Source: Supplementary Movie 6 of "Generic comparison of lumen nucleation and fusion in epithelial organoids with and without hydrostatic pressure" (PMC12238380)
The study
The authors grow three cell systems (MDCK cysts, mouse pancreatic spheres and a mouse epiblast model) from controlled initial cell numbers in microfabricated cavities, and compare how their fluid-filled lumens behave over time.

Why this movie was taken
It is the live recording of the pancreatic system, to be compared with matching movies of an MDCK cyst and an epiblast. The sphere was started from 8 cells, taken from pancreases of E13.5 CD1 mouse embryos and used without passaging. Cells sit in a laminin-coated cavity covered with Matrigel, in medium with B27, FGF2 and the ROCK inhibitor Y-27632. No further perturbation is described. Single panel, phase contrast, greyscale, with no fluorescent marker for junctions or lumens. The printed clock (hh:mm) runs from 00:00 to 17:00 over 35 frames, so about 30 min per frame; the age of the sphere at 00:00 is not stated. Scale bar 10 µm.

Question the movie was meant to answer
How do the number, size and shape of the lumens, and the sphere as a whole, change over time?

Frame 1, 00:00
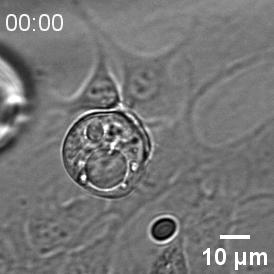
The sphere is a small epithelium built from embryonic pancreatic progenitors, already polarised enough to hold fluid in more than one place. In such spheres, cells typically face the laminin and Matrigel with their basal side and enclose lumens with their apical side. Ion transport, with chloride secretion prominent in pancreatic epithelium, draws water in by osmosis, while tight junctions limit leakage. Lumen number then depends on how fast lumens nucleate, swell and meet, and on whether the cells between them move or divide; ROCK inhibition should lower actomyosin tension and make the wall more compliant. The movie asks whether separate lumens fuse, persist or collapse as the sphere grows.

At 00:00 the sphere is about 29 µm across, with a smooth, rounded basal outline. It holds one large, round, smooth-edged compartment about 14 µm wide, probably a lumen under pressure, set off-centre so that only a thin cell layer separates it from the matrix on one side. A second, about 6 µm wide, lies within the thicker cell mass opposite and could be a small lumen or a large vacuole, since no apical marker distinguishes them. Bright granules beside the large lumen may be debris or vesicles. Flat, spread cells outside, possibly mesenchymal, touch the sphere.

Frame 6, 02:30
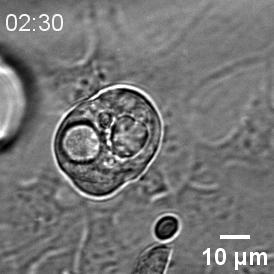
The sphere keeps two main fluid compartments apart while they change places inside it, probably because its cells are turning or rearranging. Two swings, at 00:30 and 02:00, coincide with focus changes and prove little. At matched focus, though, the large compartment crosses from one half to the other between 00:30 and 01:00, and the pair's axis swings about a quarter turn by 02:30. Mouse pancreatic organoids can rotate as a monolayer (PMC7903752), but here two basal clefts stay in place between 00:30 and 01:00 while the lumen moves. Neighbouring cells may hold the clefts while the epithelium turns inside, or the lumen may shift without rigid rotation.

The large lumen stays about 12–14 µm wide, whereas its partner goes from about 6 to 9 to 12 µm. If it is the same compartment, this favours an inflating lumen over a vacuole. Additional round spaces about 4–6 µm wide appear among the cells at 01:00–02:30, so there may be further small lumens or vacuoles. A granular cell partition still divides the two main spaces, with no fusion.

The basal outline becomes lobed and clefted, then smoother, then notched again, suggesting cells rearranging in a compliant wall. The sphere now spans about 36 µm, more than the visible lumen swelling explains, so orientation or flattening probably contributes.

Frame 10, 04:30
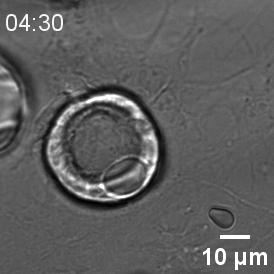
The sphere is now dominated by one rapidly inflating lumen, while a second remains separate. The larger lumen widens from about 13 to 19 µm by 03:00 and reaches roughly 25–30 µm by 04:00, whereas the other stays about 11–15 µm. The sphere grows only modestly, to about 40 µm, and its wall thins around the big lumen. Fluid secretion into a sealed cavity probably drives this, although fusion with an unseen out-of-plane lumen could contribute. The lobed basal outline rounds up, as expected if internal pressure stretches a compliant wall.

The small lumen keeps its own complete border, and at 04:00 only a thin, nearly straight septum separates the two, so they have not visibly merged. Focus shifts at 04:30, so the apparent narrowing to about 23 µm is not evidence of collapse. The pair changes orientation in every step from 02:30 to 04:00, at one focus, which supports continued turning; the apparent half turn at 04:30 comes with the focus change. At 02:30–03:00 the granular interior links the winner to the compartment already slightly larger (about 13 by 15 µm), not to its smooth 12 µm partner. That texture later fades, so the identities remain uncertain.

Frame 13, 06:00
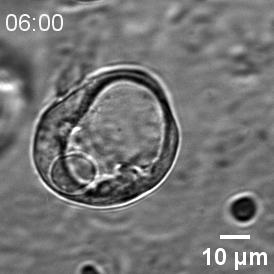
The sphere keeps swelling with its main fluid compartments still separate. At comparable focus it grows from about 44 µm at 05:00 to 49 µm at 06:00, while the large lumen is already about 31–35 µm across at 05:00 and changes little after that. This supports the earlier reading that its narrowing at 04:30 came from focus.

A small compartment about 12–16 µm wide is visible throughout. At 05:00 its side facing the big lumen is flattened, suggesting pressure across a thin partition with little difference between the two. At 06:00 its full outline overlaps the big lumen's border, as expected if they lie at different depths rather than having fused.

The small compartment appears on opposite sides at 05:00 and 05:30, but its place follows the focus: it lies on one flank at 04:00 and 05:00, and on the opposite flank at 04:30 and 05:30. Repeated half turns could do this, but so could two different small lumens at different depths, so neither rotation nor a count of two is secure here. The wall is now uneven: stretched thin around much of the big lumen, while thicker cells gather beside the small one. Their ragged inner edge at 06:00 could be bulging apical surfaces or shed debris.

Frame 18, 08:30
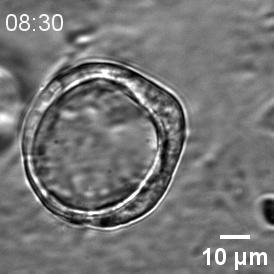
The sphere has probably gone from several lumens to one: the cells between the compartments open a passage, then withdraw into the wall. At 06:30–07:00 the main lumen is still about 32 µm wide, and the thicker cells beside it hold a rounded space of about 8–9 µm and irregular ones, including a bay about 15–20 µm long by 07:00. More than one small lumen may therefore be joining, and the ragged edge at 06:00 was probably part of this partition. At 07:30 a thin, curved septum bounds a lobe about 17 by 23 µm but seems to end freely inside the cavity, and by 08:00 only a cell spur separates a side bay from the main space. By 08:30 the visible lumen is smooth, single and about 41–46 µm wide. Tumbling could still hide a second lumen out of plane.

Merging compartments of the visible sizes would widen the main lumen by only a micrometre or two, yet the sphere itself grows from 49 to about 55 µm. If both are roughly spherical, the lumen and the whole sphere each gain some 25,000 µm³, so added fluid can account for nearly all the growth. Swelling lumens may have stretched the septum until its junctions gave way, or its cells may have rearranged. The wall remains uneven, roughly 4–9 µm thick.

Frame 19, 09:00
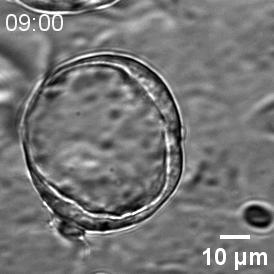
The sphere keeps a single lumen and goes on inflating it, largely by spreading its existing wall thinner. The lumen widens from about 44 to 49 µm on average, whereas the sphere gains only about 2 µm, reaching roughly 54 by 61 µm. No septum or side bay reappears after half an hour of probable turning, which strengthens the reading that the two compartments fused. Continued ion-driven fluid secretion probably supplies the volume, although a different orientation or focal plane could exaggerate the jump.

The wall now ranges from about 2 µm on its thinnest side to 6–8 µm where cell bodies, probably with their nuclei, remain. Its inner border has straighter stretches meeting at corners, so tension is probably not uniform from cell to cell. The angular basal bulge seen at 08:30 is gone, through stretching, rotation or both. A small granular body now sits against the basal surface beside the thicker wall; it could be a shed cell, a mesenchymal neighbour or debris.

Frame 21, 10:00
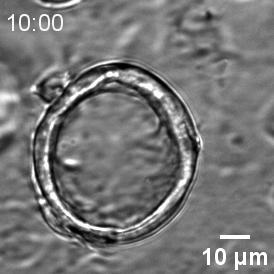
The sphere pauses in its visible expansion but keeps its single lumen, still enclosed by a continuous epithelium. Its basal outline stays at about 57–58 µm on average, while the lumen measures about 49 µm at 09:30 and about 45 µm at 10:00. Fluid loss should also shrink the outside, and it does not. The doubled inner contour at 10:00 suggests a different focal plane or orientation, so this is not good evidence of collapse.

The cell layer looks redistributed. The thickest wall, with rounded granular cells, lies on a different side at 09:30, and the thin stretch has moved to the opposite flank. By 10:00 the wall is a more even 5–8 µm. Continued rotation, cells sliding within the wall, or both could explain this.

Outside, an elongated body lies flat along the basal surface at 09:30, and by 10:00 a granular, roughly 10 µm body protrudes elsewhere. They are probably attached mesenchymal or shed cells, and half-hour sampling cannot link either to the body at 09:00.

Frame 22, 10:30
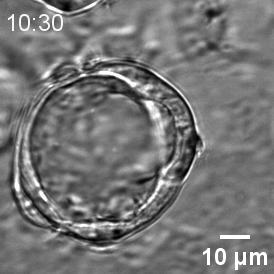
The sphere keeps its single main lumen and resumes modest expansion, but its wall becomes lopsided. The basal outline widens from about 55 to 62 µm along one axis and stays near 61 µm along the other. The lumen is now about 43–47 µm across, which supports the earlier view that it did not collapse at 10:00.

The wall thins to about 4–5 µm on the expanding flank and appears 12–14 µm thick opposite, where boundaries crossing the wall suggest individual cells. A crescent about 5 µm wide lies along this thick side. It could be an apical cell bulge, the main lumen's border seen at two depths, or a narrow new fluid space; one frame cannot decide.

The small basal point on the thick side stays in place, and the granular body opposite is only slightly displaced and looks flatter. If both are attached, the sphere turned little here, so uneven stretching or cells sliding within the wall becomes more likely. A lens-shaped cell bulges from the thin flank, either epithelial or lying outside it.

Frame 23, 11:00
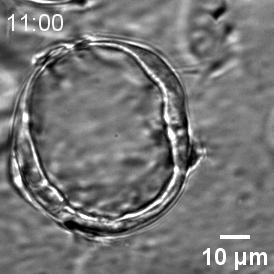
The sphere's single lumen is still inflating, now mostly along one axis, while its wall spreads thinner. The lumen lengthens from about 49 to 57 µm but reaches only about 47 µm across. The basal outline lengthens from about 62 to 67 µm and stays near 60 µm across. Continued fluid secretion into a wall of uneven stiffness could explain this, although a focus shift may exaggerate it.

The crescent on the thick side is gone, leaving one sharp apical border and a wall about 6–8 µm thick. This fits flattening of an apical bulge or loss of a doubled contour; a narrow space that joined the lumen remains possible.

The basal point stays almost in place while the flank beside it draws inward about 3 µm, leaving a tapered attachment, perhaps a cell or matrix anchor. A nearby corner of the apical border also persists, so large rotation is unlikely. The shouldered cells opposite now form a thicker, 8–9 µm stretch, suggesting local cell rearrangement.

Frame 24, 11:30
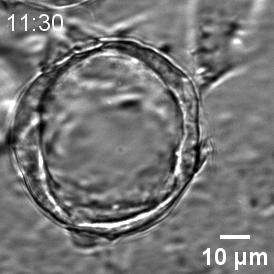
The sphere keeps its single lumen and rounds up, the flank that had drawn inward now bulging out again. Its basal outline widens from about 59 to 63 µm across the short axis but stays near 67 µm along the long one. The lumen changes little (about 48 by 57 µm), so redistributed cells or a different focal plane explain the widening better than a burst of secretion.

The wall is about 8–9 µm thick on the flank opposite the basal point, where cell boundaries are visible, and only about 3–4 µm on its thinnest stretch. A second contour inside that thin stretch probably belongs to the lumen's border at another depth; a shallow fold or narrow space is possible.

The basal point persists, moving outward about 2 µm while its taper shortens. This supports attachment and little rotation. The bulging shoulder now meets an elongated outside cell that was previously separated from it, probably through the sphere's expansion. A flat body, epithelial or mesenchymal, now shows beneath the basal surface.

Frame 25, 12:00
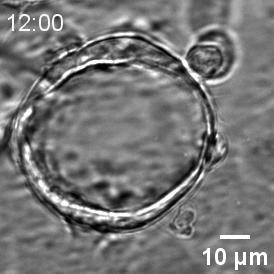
The sphere enlarges modestly and reshapes around its single lumen, whose long axis swings by roughly a quarter turn. The lumen goes from about 48 by 57 µm to 60 by 50 µm, and the basal outline widens from about 63 to 67 µm, staying near 67 µm the other way. Continued fluid secretion probably contributes, although focus could account for some of the gain.

The thickest wall, about 9 µm and granular with cell bodies, now lies on an adjacent flank, while the formerly thick flank has thinned to about 4–5 µm. Either the epithelium turned or its cells shifted within the wall. The granular basal attachment keeps nearly the same position and now bulges; it argues against turning only if it is fixed to the epithelium.

Outside, a rounded body about 16 µm wide, enclosing a granular one of about 11 µm, now touches the basal surface where an elongated cell lay. This is probably that neighbour rounding up, perhaps for division, detachment or death. A smaller granular body nearby may be a cell fragment.

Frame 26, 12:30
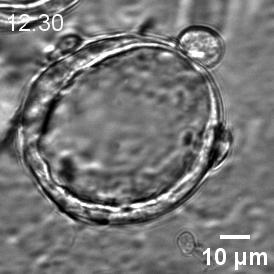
The sphere pauses in its expansion and redistributes its wall around a single, still intact lumen. The lumen stays about 56 by 52 µm, and the basal outline is about 67 µm one way and 63 µm the other. That slight narrowing is within what focus or tilt could produce, so it is not evidence of leakage.

The thick, granular wall stretch has moved by about an eighth of a turn or less, leaving one end of its former site only 3–4 µm thick. The adjoining flank has thickened to about 6–7 µm, and its apical border now has a shallow kink, perhaps at a junction between cells. The wall pattern as a whole lines up with the previous frame without any turn, and the basal attachment and rounded neighbour barely move. Local thinning and sliding of cells within the wall is therefore more likely than turning of the whole sphere.

The rounded neighbour now appears as a single granular body about 14–16 µm wide, without its larger envelope. It shows no division, so detachment or death remains possible. A smaller round body now sits beside the thick wall.

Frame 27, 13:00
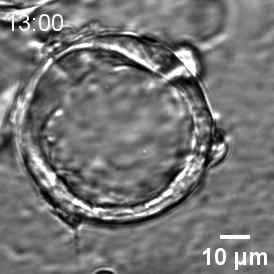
The sphere stops expanding for now and thickens its wall on a new flank, while its single lumen persists. The basal outline stays at about 66 by 64 µm. The visible lumen is slightly smaller, about 50–55 µm across, so redistributed cells or a different focal plane explain this better than leakage.

The flank beside the rounded neighbour goes from about 3–4 to 8–9 µm thick, and its thickened cells meet at a sharp boundary crossing the wall. The formerly thick flank, roughly a quarter turn away, has thinned to about 3 µm. The basal attachment barely moves, so the epithelium either turned past it or its cells slid. An arc inside another flank may be a bulging apical surface or the lumen border at another depth.

The granular neighbour has left its place, and a large, blurred round outline farther out may be that cell, detached. A smaller cap remains at the surface, perhaps another cell or a basal bleb. A new tapered basal point with a fine thread suggests a cell protrusion or matrix tether.

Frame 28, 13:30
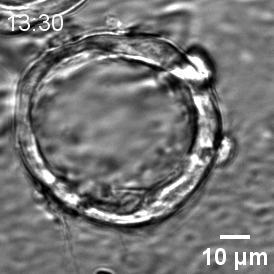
The sphere widens without visibly inflating its lumen: the gain lies mainly in a thicker wall. The basal outline goes from about 66 to 69 µm along one axis and changes little along the other, while the single lumen stays about 50–55 µm across. The flank between the surface cap and the granular attachment thickens from about 6 to 8–9 µm. Cells sliding or rounding up within the wall could explain this, as could a tilt or focus shift.

The cell boundary crossing the wall keeps nearly the same position along the circumference, and the cap and attachment move outward with the basal surface. This makes large rotation unlikely. The boundary has broadened and now looks continuous with the cap, so the cap may be a basal bleb or a cell being squeezed out between neighbours; overlap in depth could mimic this.

A folded, granular patch appears against the apical surface opposite, perhaps bulging cells, shed material or wall at another depth. No complete septum divides the lumen. The basal point has flattened, but fine threads still trail from it.

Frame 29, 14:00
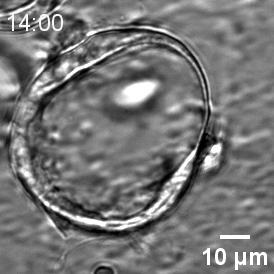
The sphere inflates its single lumen again and stretches one flank very thin. The lumen goes from about 50–55 µm across to roughly 65 by 53 µm, while the basal outline, now about 70 by 64 µm, changes much less. Thinning wall therefore seems to account for most of the gain, probably driven by continued fluid secretion, although a focus shift could exaggerate it.

The flank between the former cap and the granular attachment thins from 8–9 to about 2 µm, and granular cells now make a wall about 8–9 µm thick on an adjacent flank. The cap and the cell boundary are gone from the rim, so the epithelium probably turned or its cells slid. A blurred, lens-shaped body now overlies the lumen; it could be the cap cell, a rounded wall cell at another depth, or a cell shed into the lumen.

The basal surface dips inward by the persistent attachment, perhaps because it restrains expansion locally. A straight process about 15 µm long now leaves the opposite basal side, probably a cell protrusion or matrix tether.

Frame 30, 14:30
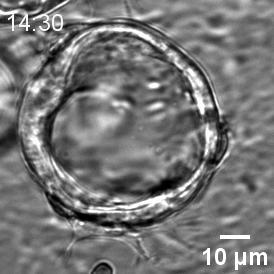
The sphere redistributes its wall around the lumen without changing its overall size. The basal outline stays at about 68 by 65 µm, while the visible lumen goes from about 65 by 53 to 58 by 50 µm. Simple leakage should shrink the outside too, so cells or wall moving in from other depths, tilt or a focus shift is more likely.

The flank that was stretched to about 2 µm is now about 5–6 µm thick and crossed by a distinct gap, probably a cell boundary. Opposite, granular cells form a wall about 9–10 µm thick. A ridge there indents the apical border, and a curved edge runs from it across part of the lumen before fading. It is probably a bulging cell or fold; a partial septum is possible, but it does not close off a second lumen.

The large lens-shaped body is gone, leaving small patches, so shedding remains unproven. The attachment has flattened against the basal surface and the adjacent dip has filled out. The straight process is gone, and branched threads now show nearby, either protrusions or matrix tethers.

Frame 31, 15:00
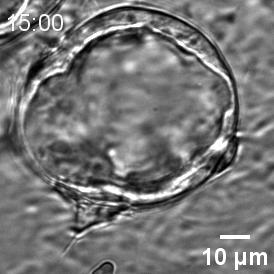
The sphere inflates its single main lumen again, mostly along one axis, stretching the flank that was thickest. The lumen goes from about 58 by 50 to roughly 68 by 55 µm, while the basal outline gains only about 5 µm on its long axis, to roughly 73 by 67 µm. Continued secretion probably contributes, but a tilt or focus shift could exaggerate a jump this large.

The 9–10 µm granular wall is now about 2 µm thick, and an adjacent flank holds lens-shaped cells 6–8 µm thick. Their apical surfaces meet at inward cusps, possibly at cell junctions. The curved edge across the lumen is not visible, but a broad bay, about 30 µm across its mouth, now lies between two facing apical ridges in the same part of the cavity. The edge could have been a fold or bulging cell, or the rim of a partition that now lies out of the focal plane.

The basal surface has withdrawn about 7 µm on one side, leaving a triangular, granular body tapering to a thread. It is probably an attached cell stretched as the sphere moved away, though a wall cell's protrusion is possible. The opposite attachment persists, with a new straight process beside it.

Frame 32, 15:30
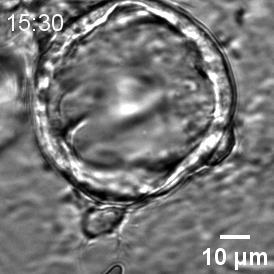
The sphere rounds up and its wall looks thicker almost everywhere, while the main lumen's section contracts. The visible lumen goes from roughly 68 by 55 to 55 by 53 µm, but the basal outline only from about 73 by 67 to 68 by 68 µm. The wall's apparent area rises by roughly half, from about 900 to 1,300 µm², too much for growth in half an hour, so a different focal plane or orientation probably dominates. Some fluid loss could contribute to the narrowing of the long axis.

The flank stretched to about 2 µm is now a granular wall about 10–12 µm thick. Beside it, a sharp curved edge hooks into the lumen, much like the one at 14:30, and a blurred band continues in line with it past the middle. Its return suggests a persistent fold, bulging cell or septum remnant; no closed second lumen is visible, but a septum out of focus cannot be excluded. A bright, defocused patch lies near where the lens-shaped body was at 14:00, so that body is more likely something above or below the focal plane than a cell shed and lost.

Outside, the triangular body has become a smooth oval about 14 by 10 µm still touching the basal surface, which supports an attached cell retracting its process. The opposite attachment persists.

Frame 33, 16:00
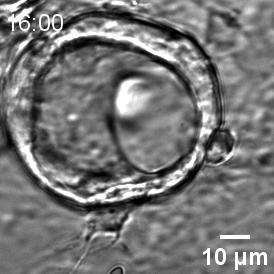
The sphere may hold two fluid compartments after all: a thin, curved partition now bounds an oval space about 28 by 34 µm against one side of the main cavity. Its edge is sharp on the inner side and below, runs into the apical border, and fades above, so it could be a complete septum, an open bay or a dome-shaped fold seen through the depth of the sphere. The hooked edges at 14:30 and 15:30 were probably parts of this structure, so my repeated "single lumen" reading, and complete fusion by 08:30, are now less certain. A septum this size is unlikely to have formed anew in half an hour; turning or a focus change more likely exposed it.

The whole cavity spans about 55 µm and the basal outline about 72 by 66 µm, so little net inflation is evident. Granular cells form a wall 8–10 µm thick along one flank.

The sphere has shifted away from its persistent attachment, which is now a rounded body about 9–12 µm wide, still touching. The oval neighbour has spread again, extending branched processes, which supports a living, attached cell.

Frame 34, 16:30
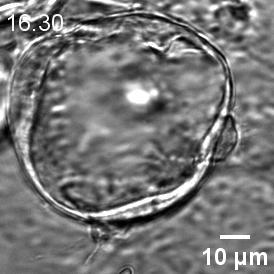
The sphere swells again and stretches its wall thin, and the partition that seemed to divide its cavity no longer crosses it. The cavity widens from about 55 to roughly 65 by 57 µm, while the basal outline gains less, from about 72 by 66 to 76 by 70 µm. The flank next to the former oval space thins from about 8 to 2–3 µm. Continued secretion into a compliant wall fits this, but focus has also changed.

A folded, double-arched edge, about 23 µm wide, now lies against the apical side of one flank. It could be the partition's remnant after it opened and recoiled, or bulging cells, with an intact septum now out of plane. Two compartments at 16:00 therefore remain unproven. Joining them would not by itself enlarge the whole cavity.

The rounded attachment flattens into a lens about 15 by 7 µm against the expanding basal surface, and the branched neighbour is reduced to a small granular body with a thread, probably compressed or retracting.

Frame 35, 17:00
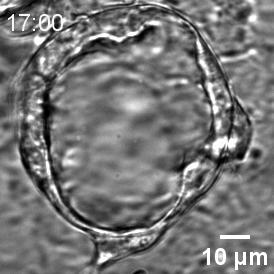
The sphere ends the movie with one visible cavity, its wall thick again as cells bulge apically. The cavity stays similar in size, about 68 by 52 µm, while its long axis swings by roughly 35° and the basal outline stays near 77 by 72 µm. With so little outer change, turning, cell sliding or a focus shift explains the new shape better than leakage.

No partition crosses the cavity. The folded edge is probably now part of a scalloped apical border over a 10 µm thick wall, which favours bulging cells over a recoiled septum. On the flank beside the lens-shaped attachment, a cell about 10 µm thick protrudes into the lumen, separated from its neighbour by a deep apical cleft and a bright granular cluster. Rounding, division or extrusion are possible; none is shown.

The lens has grown to about 20 µm long, and the small threaded body is now a broad triangular cell, suggesting respreading.

Overall, the sphere went from 29 to about 75 µm across and from at least two compartments to probably one, though an out-of-plane septum remains possible.

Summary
This sphere is a closed epithelium of pancreatic progenitors. Its cells probably secrete ions into sealed lumens, so water follows and stretches a compliant wall; ROCK inhibition may increase that compliance. In very similar medium, E10.5 pancreatic organoids form a monolayer tight to 10 kDa dextran and typically end with one lumen (PMC12807866). At 00:00 the sphere was about 29 µm across, with a 14 µm compartment and a second of about 6 µm that was perhaps a vacuole; other small spaces appeared among the cells by 02:30. The compartments changed places between 00:30 and 04:00, so the sphere probably turned early on; later swings at 04:30–05:30 follow focus changes. One compartment swelled quickly from 02:30, reaching about 31–35 µm by 05:00, while visible smaller ones stayed near 11–16 µm. Between 07:30 and 08:30 the cells between them probably opened and withdrew, leaving one visible lumen. By 09:00 it was about 49 µm wide inside a wall 2–8 µm thick. The diameter then rose more slowly and unevenly, with thick and thin wall regions changing places through turning, cell sliding or focus. By 17:00 the sphere measured about 77 by 72 µm and its lumen about 68 by 52 µm, with apically bulging cells along a thick wall.

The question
The movie answers partly. Growth is clear: between 00:00 and 17:00 the sphere's diameter rose about 2.5-fold and its main lumen's about fourfold. The diameter rose fastest before 09:00 (about 3 against 2 µm per hour), but if the sphere stays round its total volume kept rising at least as fast afterwards. Visible lumen number went from at least two, separate at 00:00–06:00, to probably one. The septum with a free end at 07:30, the spur at 08:00 and the smooth cavity at 08:30–09:00 support fusion as the lumens swelled, but the opening itself fell between frames. A possible third lumen at 04:00–05:30 and the partition at 16:00 leave the exact count open. Lumen shape went from round to a changing oval with corners at 09:00 and a scalloped border at 17:00. Single-plane frames cannot give reliable volumes or separate short-term shrinkage from tilt. One sphere cannot show what is typical.

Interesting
1. The lumen's section repeatedly widened and narrowed between half-hour frames (about 58 by 50, 68 by 55, then 55 by 53 µm at 14:30–15:30) while the basal outline changed less. Other pancreas and bile-duct cancer organoid cultures include spheres that inflate and suddenly collapse as a whole (PMC7903752); here the outside did not collapse, so turning, cell sliding or focus is likelier than leakage. Fast 3D imaging with a membrane label and a lumen dye would separate these.

2. A curved edge entered the lumen at 14:30 and 15:30, facing ridges flanked a bay at 15:00, and a partition about 28 by 34 µm appeared at 16:00. It may be a lasting septum remnant, an unfused compartment or a fold of bulging cells. In the paper's simulation of pancreatic dynamics, a finger of cells outlasts lumen fusion, which makes a remnant plausible but proves nothing here. Confidence is low. Live ZO-1 and apical markers in 3D, then laser cutting of the edge, would test this.

3. Cells outside stayed at the basal surface, rounded and spread again, and at 11:00 and 14:00 the nearby surface dipped inward. I am fairly sure some are living attached cells, but unsure that they restrain the sphere. Staining for PDGFRα and E-cadherin would identify them; ablating them, or sorting out mesenchyme beforehand, would test their effect on growth and shape.

